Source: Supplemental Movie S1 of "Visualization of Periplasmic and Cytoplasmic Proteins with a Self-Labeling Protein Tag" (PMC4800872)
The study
The authors test HaloTag, a 34-kDa self-labelling protein domain that covalently binds an added dye ligand, as a tag for imaging proteins in two compartments of Escherichia coli. Their test proteins are DsbA, a disulfide bond oxidase that is naturally exported to the periplasm, and ClpP, a cytoplasmic protease.

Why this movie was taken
It is the live-cell recording of the DsbA-Halo fusion, made from the chromosomal dsbA locus; other movies show comparison fusions. Cells in mid-exponential growth were labelled with 0.5 µM TMR ligand (a red-emitting dye, shown here in greyscale), washed extensively and imaged on an agarose pad by epifluorescence with a 100× objective. Brightness reports TMR; the dye is meant to mark the HaloTag fusion. Single panel, one group of cells. Exposure 200 ms; the printed clock runs from 0 to 19.8 s over 100 frames, about 0.2 s apart. Scale bar (white) 1 µm.

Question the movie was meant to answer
Where in living cells is the labelled DsbA-Halo signal found, and does its distribution change over seconds?

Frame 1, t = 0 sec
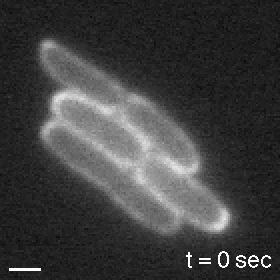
DsbA is a soluble thiol oxidase that works in the E. coli periplasm, the thin compartment between inner and outer membranes. From other work, it is exported through the Sec translocon while still being made, donates its disulfide to cysteines of newly exported proteins, and is reoxidised by DsbB in the inner membrane. Here DsbA carries HaloTag, which must itself fold after export to bind TMR. The movie asks whether the labelled fusion is found in the envelope, and whether its distribution holds over seconds.

At the start, the fusion outlines every rod in this small cluster, leaving the cell bodies dimmer, as expected for a periplasmic protein. The interiors still exceed background, probably largely because epifluorescence collects envelope signal from above and below; some cytoplasmic fusion or residual dye cannot be excluded. Flanks pressed against neighbours shine brighter, probably because two envelopes add together. Some free poles are also bright, notably one end of the middle row, which could mean a wider periplasm there or simply more curved envelope in view. The middle row is crossed by a faint division site, and the upper row narrows midway, so the cells are probably at late division stages. One frame cannot show whether the fusion moves, nor separate periplasm from either membrane.

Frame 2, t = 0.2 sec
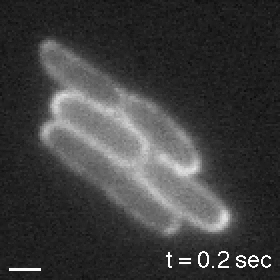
The fusion keeps outlining every cell, but its brightness along the envelope is already uneven in a different way after 0.2 s. The patches flanking the middle row's division site have evened out, while the lower row's free pole and the rounded pole of the upper row beside the middle row have brightened. The bright free pole of the middle row persists. Such fast local changes would fit labelled DsbA-Halo diffusing within the periplasm: in other work, soluble periplasmic proteins cover roughly a micrometre in this time. A small focus shift or noise could also contribute, so one interval does not establish mobility.

At the division site, the envelope of one daughter now traces a clearer rounded new pole, strengthening the late-septation reading. Wall growth is far too slow to build that in 0.2 s, so signal there was redistributed or better resolved. The interiors gain no obvious signal.

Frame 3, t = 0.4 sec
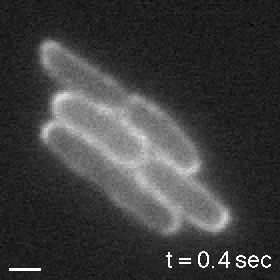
The fusion keeps its envelope pattern while its brightness rearranges again, in opposite directions at different poles. The upper row's outer pole and the lower row's far pole gain clearer rims, while the upper row's pole beside the middle row loses the strong brightness it had 0.2 s ago. Because gains and losses occur together, bleaching or a uniform focus change explains this poorly, although slight tilt or cell movement could still contribute. Redistribution of labelled DsbA-Halo along the periplasm remains the likelier reading.

Simple free diffusion, as I suggested earlier, may be incomplete: an abundant, freely mixing pool should look nearly even over a 200 ms exposure. Such patches could mean few labelled molecules, or brief slowing by binding to substrates or membranes; this movie cannot yet distinguish them.

The middle row's free pole stays bright, so a lasting geometric contribution there is plausible. The interiors remain dimmer, with no sign that fusion is entering the cytoplasm.

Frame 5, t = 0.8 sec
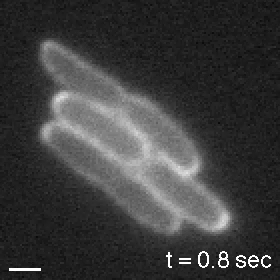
Labelled DsbA-Halo stays in the envelope while its short-lived patches keep changing, with no net flow toward any pole or septum. Beads of signal along the middle row's flanks at 0.4 s are smoother by 0.8 s, as is the patch at the upper row's constriction. Meanwhile, the upper row's pole against the middle row regains brightness on its inner side, and the lower row's end poles fade slightly. These changes are about as large as the flicker between neighbouring frames, so I earlier read too much into individual polar gains and losses; together they fit chance fluctuations in a mobile pool, but noise and small focus changes still contribute.

Both outer poles of the middle row stay bright, although the brightest part of each cap varies. Probably, geometry or a roomier polar periplasm sustains the average while molecules exchange through it. The dividing daughters' new pole remains outlined, and the interiors stay dimmer.

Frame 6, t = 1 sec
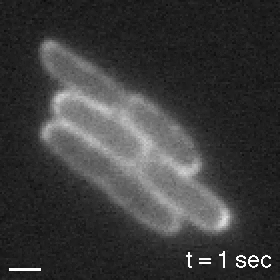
Labelled DsbA-Halo stays in the envelope, and its distribution again changes only locally, by about as much as in earlier intervals, with no net movement along the cells. In the middle row, the cap farthest along keeps its strong signal but concentrates it more on its outermost arc. The fusion also becomes less even along the inner flank of the neighbouring upper-row pole. Both fit molecules exchanging within a persistently bright pole, though noise and focus remain alternatives.

The dividing sites show the same variability. The middle row's rounded new pole is less sharply outlined than at 0.8 s, while in the upper row one daughter's end at the constriction now looks rounder and better defined. Septa cannot be built or undone in 0.2 s, so the signal tracing them must be varying, not the wall. The upper-row outline supports late division there too, but cannot show whether the daughters' periplasms are still connected. Interiors remain dimmer, with no sign of fusion accumulating in the cytoplasm.

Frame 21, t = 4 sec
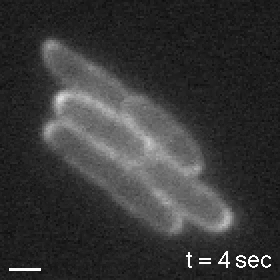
Over three seconds, labelled DsbA-Halo keeps its envelope distribution while the brighter stretches within it continue to come and go. The far cap of the middle row stays bright, although less intensely than at 1 s, and the shared flanks remain strong but are beaded in different places. Signal at the middle row's division site is now concentrated on the side touching the upper row, within its usual variability, so it is no evidence of recruitment to the septum.

In other work, freely diffusing periplasmic proteins of this size could cross much of a cell in this time. If this fusion is similarly mobile, a lasting bright cap needs a maintained cause, probably geometry or local periplasmic volume, rather than leftover molecules. A bound fraction would also look stable, and only bleaching-recovery or single-molecule tracking could separate these.

Envelope and interiors look slightly dimmer together, probably from TMR bleaching rather than loss of fusion. There is still no sign of cytoplasmic accumulation.

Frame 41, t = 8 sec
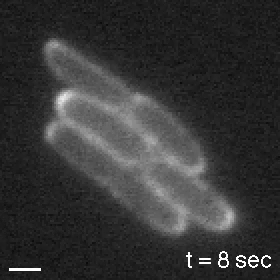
Labelled DsbA-Halo keeps its envelope outline at 8 s, but its signal no longer fades evenly. Since 4 s the flanks and interiors have lost roughly another tenth, and the flank shared by the upper and middle rows about 15%. Both outer caps of the middle row and the upper-row pole beside it have stayed nearly level. That flank therefore looks weaker through a lasting decline, not just the flicker, so the poles hold a growing share of the remaining label. If every molecule mixed freely through its cell, poles and flanks should bleach in step. Part of the polar fusion may therefore exchange slowly, or more label may be arriving there; protection of the dye at poles is also possible. I see no visible flow.

The fusion traces rounder daughter ends at the middle row's division site and the upper row's constriction. At typical growth rates, a cell would lengthen by only about ten nanometres in four seconds, so this probably reflects fluctuating signal or focus rather than septation progressing. The interiors remain dimmer than the envelope, with no sign that the fusion has moved into the cytoplasm.

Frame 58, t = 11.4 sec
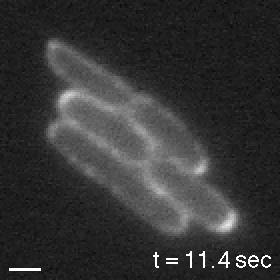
Labelled DsbA-Halo still outlines every cell at 11.4 s, and fast polar flicker now overlies the slower trend. The far cap of the middle row dims to about shared-flank level for one frame at 11 s, then regains a strong crescent within about 0.4 s. A cap made only of stably bound fusion should not do this, so some polar molecules are probably mobile or bound only briefly. Averaged over the last second, however, the main caps still hold roughly four-fifths of their starting signal, while flanks and interiors hold about 70%. The poles may therefore contain both a mobile share and a share that exchanges slowly.

The neighbouring upper-row pole sharpens into a compact bright spot at 11.4 s, although its cap was already favoured. These cells have separate periplasms, so fusion cannot pass between them. The two poles have flickered almost independently so far, so a common focus change is unlikely to explain most of the flicker, although it could contribute here. One compact spot is not evidence of lasting clustering. The middle row's division site shows no lasting enrichment, and the interiors remain dimmer without accumulating fusion.

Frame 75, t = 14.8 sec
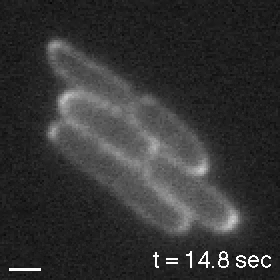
Labelled DsbA-Halo keeps its envelope distribution at 14.8 s, with no net drift along the cells, while some poles stay favoured. The upper-row pole beside the middle row remains brighter than most of its flank through the last second, although the peak shifts around the cap. Its mean signal is even slightly higher than around 8 s, while flanks and interiors have faded further, so a lasting polar excess underlies the flicker. The middle row's far cap also stays bright, below its 11.4 s maximum. A roomier or more strongly curved pole could explain a steady excess in a mobile pool, but not why the poles fade more slowly than flanks. Slow exchange or binding of part of the polar fusion, or a more light-resistant dye there, must also be considered.

At the middle row's division site, signal on the side touching the upper row now persists for most of a second, and appeared there at 4 s too. The daughter's new pole meets a neighbour's envelope there, so overlap probably contributes; septal recruitment need not be invoked. The interiors remain dimmer, without accumulating fusion.

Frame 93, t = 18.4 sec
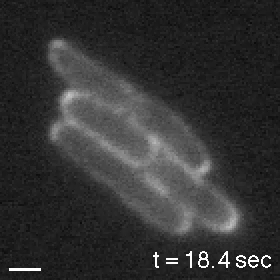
Labelled DsbA-Halo keeps its envelope distribution to 18.4 s, and its strongest polar rearrangement since the opening seconds falls in this interval. At the upper-row pole beside the middle row, the fusion brightens sharply at 15.6 s and holds a strong crescent for roughly 0.8 s, before settling back by about 17 s. That episode outlasts the usual one- or two-frame flicker, as brief retention or chance crowding at the pole would, yet it reverses, so it is no growing aggregate.

Along the flank shared by the lower row and the middle row's outer daughter, a stretch just under a micrometre long is bright at 18.4 s. It was clearly fainter 0.2 s earlier, though a patch of similar strength appeared at 17.8 s, slightly displaced. A stable aggregate or anchored cluster should not come and go like this; mobile molecules, plus small focus changes where two envelopes overlap, probably explain it better.

Both outer caps of the middle row remain bright while flanks and interiors keep fading. Signal where the dividing site touches the upper row is present again, fitting overlapping envelopes more than septal recruitment. Interiors stay dimmer, so the fusion shows no relocation to the cytoplasm.

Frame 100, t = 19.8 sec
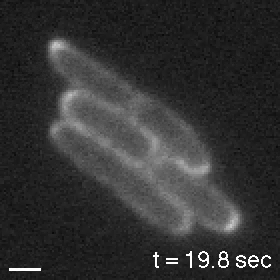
Labelled DsbA-Halo ends the movie in the envelope, as it began, and its local brightness is still rearranging. The stretch along the flank shared by the lower row and the middle row's outer daughter weakens over about half a second and is gone by 19.2 s, which argues against a stable aggregate there. At the upper-row pole beside the middle row, the fusion is almost evenly spread at 19.6 s, then forms a strong crescent reaching onto the inner flank 0.2 s later. The upper row's opposite pole also brightens over the last second. The middle row's far cap stays bright throughout, its peak moving along the arc.

By the end, flanks and interiors have lost nearly two-fifths of their starting signal, but the main outer caps only about a fifth to a quarter. The fast flicker suggests mobile molecules; the uneven fading suggests that part of the polar fusion exchanges slowly or is retained, though dye behaviour at the poles could also contribute. Noise and focus still add uncertainty, and the movie gives no diffusion rate. Interiors remain dimmer, without cytoplasmic accumulation.

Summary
DsbA is exported to the periplasm of E. coli, where it oxidises cysteines of newly exported proteins and DsbB recharges it (PMC10344953); this is not visible here. In this movie, labelled DsbA-Halo outlines every rod from 0 to 19.8 s, with dimmer interiors. Two changes occur within that outline. Patches flicker in as little as one 0.2 s frame, with no net flow: the middle row's far cap dims at 11 s and recovers by 11.4 s, and a flank stretch appears at 18.4 s and is gone by 19.2 s. One upper-row pole stays unusually bright from 15.6 to about 16.2 s. More slowly, the signal becomes relatively more polar: flanks and interiors lose nearly two-fifths, the main outer caps about a fifth to a quarter. The overall loss is probably TMR bleaching. Much of the fusion is probably mobile, but part of the polar pool may exchange slowly. The cluster also shifts by about 0.3 µm, so the kymograph's fading band mostly reflects a pole leaving the sampled line. The middle row shows a division site and the upper row a constriction, but septation does not measurably advance in 20 s.

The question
The movie answers this partly. It clearly places most resolvable labelled fusion in the cell envelope: frames at 0, 0.8, 4, 14.8 and 19.8 s all show bright outlines around dimmer interiors. In the companion recording, cytoplasmic ClpP-Halo with the same dye instead fills the cell bodies, so the outline is not just how TMR stains cells. Resolution cannot separate periplasm from either membrane, and out-of-focus light prevents excluding a small cytoplasmic pool. Over seconds the envelope pattern holds, with no relocation to the cytoplasm or lasting enrichment at septa, but its polar share rises. Local brightness changes, as at 11–11.4, 15.6–16.2, 18.4–19.2 and 19.6–19.8 s, suggest mobility without proving it or giving a diffusion rate. None of the recordings described shows Halo-free cells given TMR.

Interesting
First, outer poles hold more signal than the new poles at division sites and fade more slowly than flanks. I am fairly sure of both, unsure of the cause. A roomier periplasm alone would not make a freely mixing pool fade unevenly. In the companion movies, DsbA-sfGFP has no such bright caps and fades about equally everywhere, while DsbA-HaloSS, also carrying TMR, again has bright caps that mostly fade more slowly. The tag or dye, rather than DsbA or pole shape, may therefore favour poles, although those are different cells and settings. An inert periplasmic HaloTag, another ligand and photobleaching recovery at a pole could test this.

Second, the patches flicker more than the interiors at similar brightness. Few labelled molecules in view, or brief binding to substrates or DsbB, could cause this; confidence is low to moderate. DsbA-sfGFP shows a similar envelope-to-interior difference, so the flicker need not be a Halo effect, and cell-edge movement may contribute. Fixed cells would measure noise and focus effects; single-molecule tracking with a DsbA active-site mutant or without DsbB would test binding.

Third, the middle row's division site is about as bright as flanks where two neighbouring envelopes meet, and brighter than single free flanks. Two daughter envelopes side by side can account for that without septal recruitment; confidence is moderate. Bleaching one daughter would show whether the compartments are still connected, with FtsZ or a membrane dye staging division.

